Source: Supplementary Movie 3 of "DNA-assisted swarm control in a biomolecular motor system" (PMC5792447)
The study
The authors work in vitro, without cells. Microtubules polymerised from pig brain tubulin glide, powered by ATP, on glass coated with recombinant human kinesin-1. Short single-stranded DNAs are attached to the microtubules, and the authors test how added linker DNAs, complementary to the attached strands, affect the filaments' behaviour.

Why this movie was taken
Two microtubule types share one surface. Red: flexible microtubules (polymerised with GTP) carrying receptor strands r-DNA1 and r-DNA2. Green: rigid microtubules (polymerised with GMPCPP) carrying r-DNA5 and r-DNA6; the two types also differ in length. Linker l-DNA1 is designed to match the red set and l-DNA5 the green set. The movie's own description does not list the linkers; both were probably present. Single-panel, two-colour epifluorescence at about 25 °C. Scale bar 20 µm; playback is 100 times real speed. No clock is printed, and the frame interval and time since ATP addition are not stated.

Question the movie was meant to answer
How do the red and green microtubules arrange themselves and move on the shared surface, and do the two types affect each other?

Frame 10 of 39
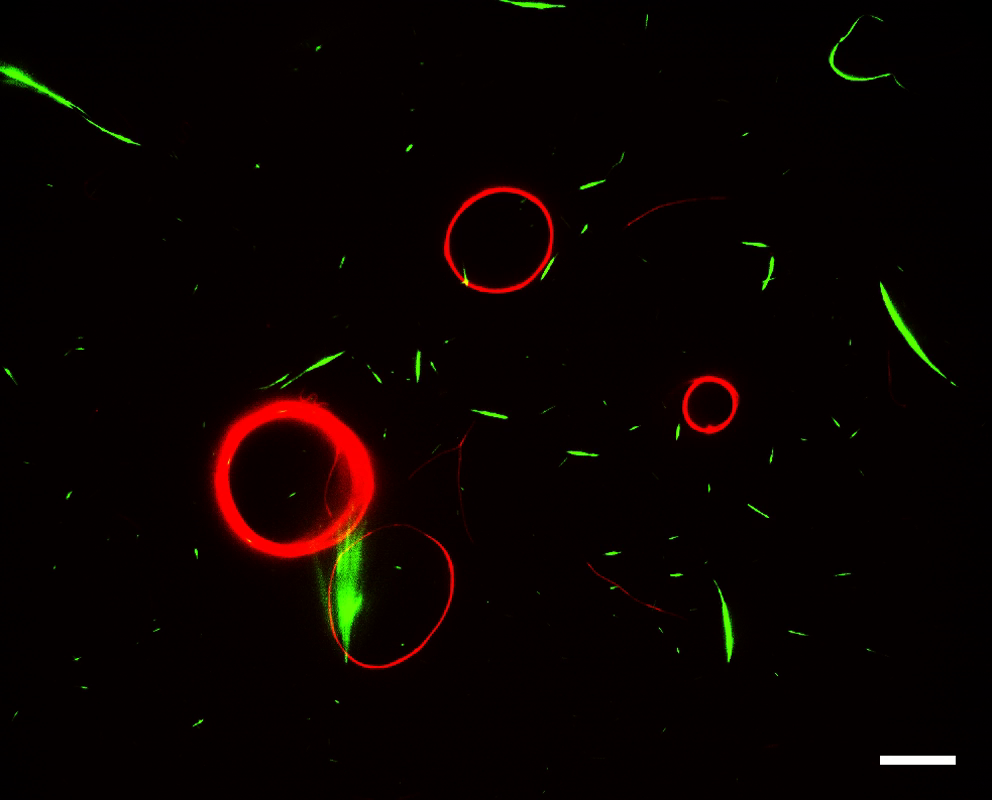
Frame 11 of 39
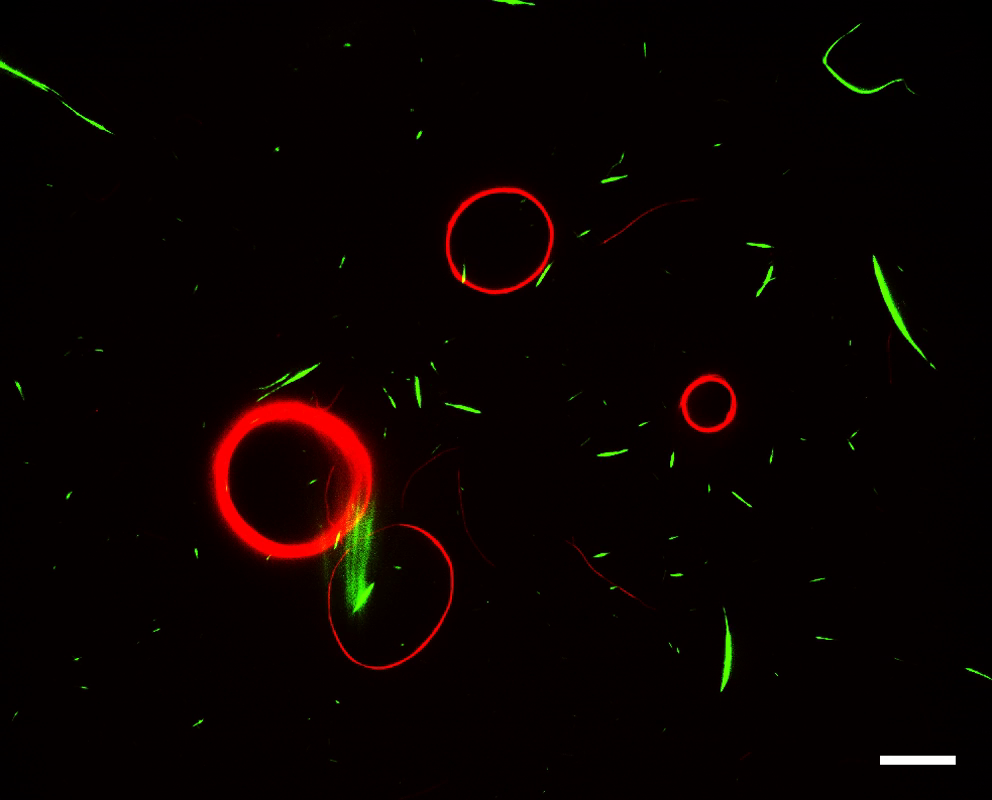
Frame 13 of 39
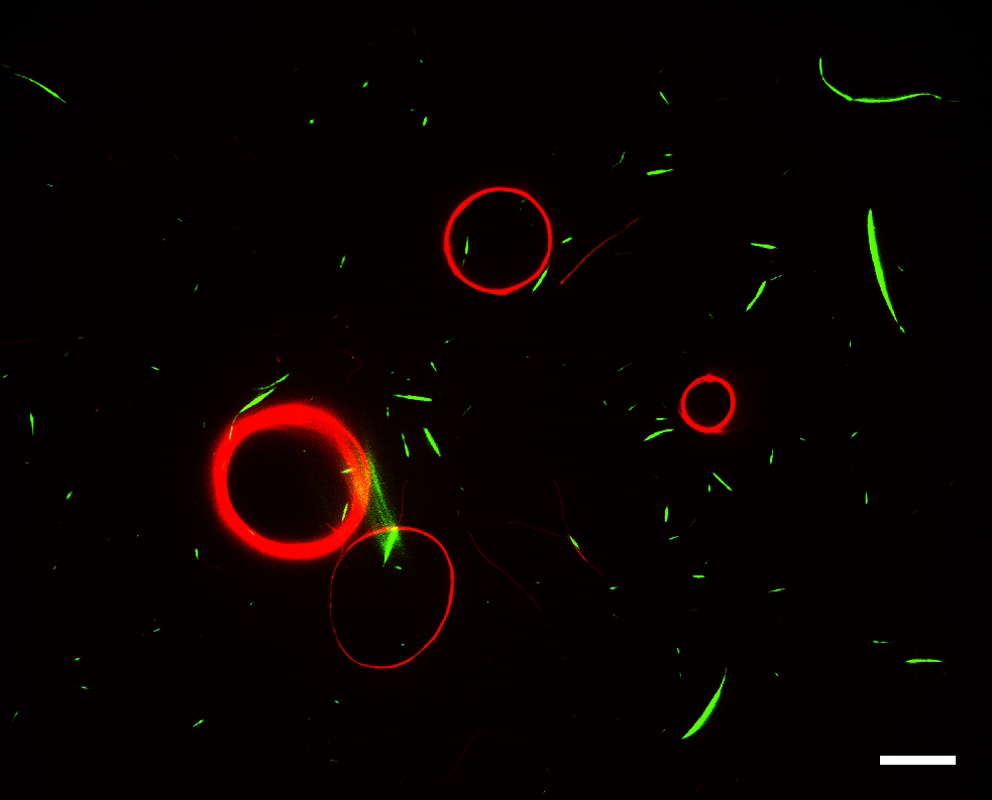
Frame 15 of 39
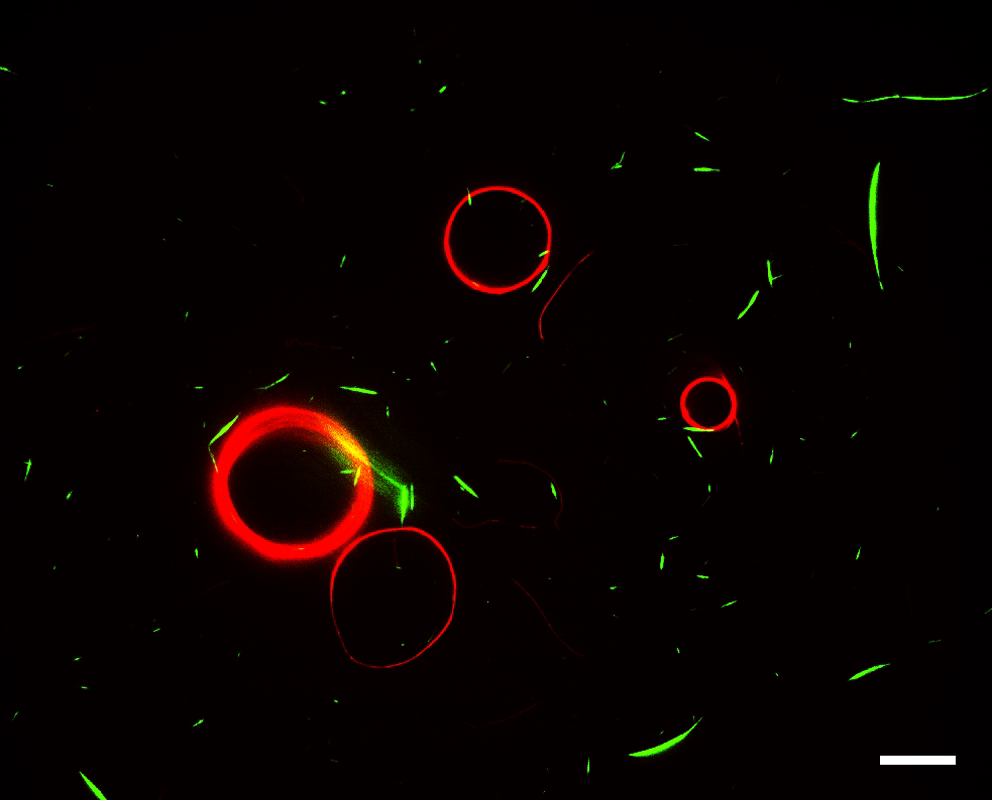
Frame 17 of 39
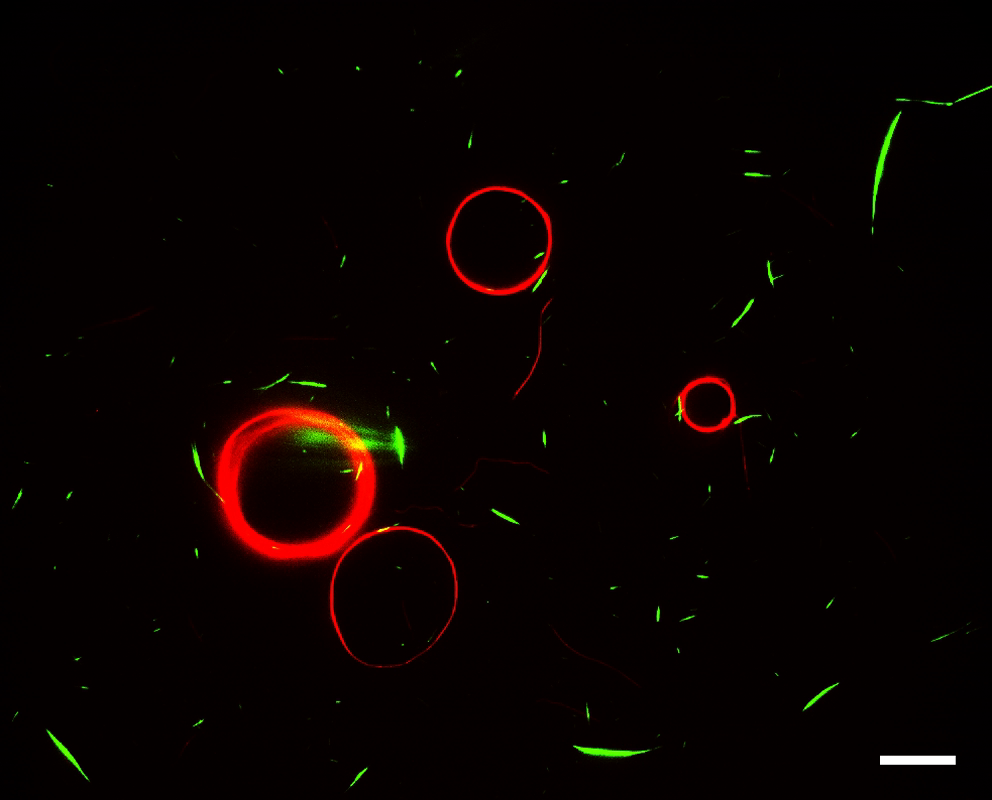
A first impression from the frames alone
Two matching rings sit tangent for the whole movie without fusing, with rims running opposite ways at the contact. Both rings carry the same DNA set and lie at or near contact for 29 intervals, yet they do not merge. Because both circulate counterclockwise, filaments pass each other antiparallel at the contact. Linker DNA may not hold filaments that shear past at twice gliding speed, so motion direction would act as a second recognition rule beyond sequence, and same-handed rotation would keep neighbouring rings from coalescing.

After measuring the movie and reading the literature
Two neighbouring same-handed microtubule rings do not fuse
One pair of DNA-coated microtubule rings, both turning counterclockwise, stays side by side for about five minutes with neighbouring rims running in opposite directions and does not merge, but a clear gap separates them in half of the 30 images and contact is unresolved in the other half, so the movie does not show why they stay apart.

In this cell-free assay, flexible red microtubules carrying matching DNA gather into rotating rings. The first reader saw a thick and a thin ring side by side that never merge, and proposed that opposite motion at their contact stops DNA linkers from holding them.

The tests that would decide the cause cannot be run: there is no opposite-handed ring pair, no pause of motion and no image fine enough to show molecular contact. What follows concerns one pair of rings.

Seen: all four of four rings turn counterclockwise on screen, and local tracking beside the contact shows the two rims running in opposite directions. The thick rim appears somewhat slower there than in three other sectors, unexplained. The rings stay separate in all 30 images, about five to seven minutes at the published speed (inference).

The contact is weaker and less certain than described. In 15 of 30 frames a trough below half maximum separates the rims at every angle checked; in the other 15 it does not at one or more angles, and at frames 14 and 18 the trough almost disappears. A synthetic series shows that such shallow troughs mean about 0.3 um or less. The rings also part again, from about 0.4 um at frame 25 to 2.5 um at frame 28. Linkers about 10 nm long cannot span the clear gaps, but contact during the close frames is not excluded.

Single filaments give hints only. One red filament inside the thick ring, moving against its rim, appears to pass through and emerge beside the thin ring in that ring's direction (frames 10-14). One red strand arriving parallel to the thin ring is absorbed (frames 22-27), suggesting that binding still works. Against a direction rule, the passing filament met the rim steeply, one filament crossing the thin ring steeply was also not caught (frames 20-27), and one entering the thick rim at frames 16-19 has an unresolved fate. Crossing angle explains these as well.

Movie 2 has one ring, also counterclockwise; Movie 4 shows no tangent pair in sampled frames. The paper pictures neighbouring rings in Fig. 3d and this experiment in Fig. 4 without discussing rotation sense or ring fusion in the passages read.

Most likely each ring keeps to its own track with only intermittent close approach (about 55%). A polarity rule is plausible (about 25%) but untested. New here is only the measured antiparallel arrangement of one non-fusing pair.

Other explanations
1. Polarity rule (linkers cannot hold antiparallel rims), about 25%. For: 1 of 1 filament seen moving against the adjacent thick rim (frames 10-14) appears to pass through it and emerge beside the thin ring; 1 of 1 clear parallel arrival at the thin ring (frames 22-27) is taken in; the rings separate again after near-contact. Against: the passing filament met the rim steeply; a red filament crossing the thin ring steeply (frames 20-27) was also not captured, so angle explains both; a filament heading left into the thick rim at frames 16-19 vanishes there, capture or crossing unresolved. Its identity through the saturated rim is inferred.
2. Steric, height or focus separation of a piled-up thick ring, about 15%. Thin-strand position against thick edge correlates only 0.43 over 27 frames, under two turns: inconclusive, and the edge measure is biased as stated.
3. Linkers exhausted or saturated, about 5%. Against: the one absorption at frames 22-27, though this movie has no no-linker control.
4. Imaging artefact: rejected for persistence and rotation, since frames are distinct and lags reverse with time. Green bundles bleed into red at frames 10-17 and clipping of the thick ring still limits the gap measurement.

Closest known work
Nearest opened: PMC5792447 (source). Same system, coexisting rings in Fig. 3d; it gives no rotation sense or contact analysis in what was read. Left as new: only the measured counterclockwise rotation of both neighbours and their antiparallel rims.
PMC6079095 (opened, keyword passages; same group): circular DNA swarms tuned by stiffness, length and linker dose; no ring-ring contact or antiparallel capture in those passages.
PMC8287809 (opened, keyword passages): gliding patterns of microtubules of different stiffness, no DNA linkers; nothing on tangent rings in those passages.
PMC11268426 (not opened; abstract opening only): bidirectional sliding in depletion and kinesin-14 bundles; different motor and geometry.
From memory, not found in the searches, leads only: preferential counterclockwise microtubule rings; polarity sorting of gliding bundles.

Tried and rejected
Whole-rim correlation for the thin ring gave -1 deg because the thick rim lay in its window; masking gave -24. The first small-ring fit failed and was redone. Integrated intensity as a test of exchange: rejected, thick ring saturated. The single gap number per frame overstated separation where the trough stayed above half maximum, so the claim of a gap in most frames was withdrawn in favour of 15 of 30. A box test for the bridging strand did not isolate it; that claim rests on filtered images. Steric coupling was inconclusive. Literature searches found no direct match.

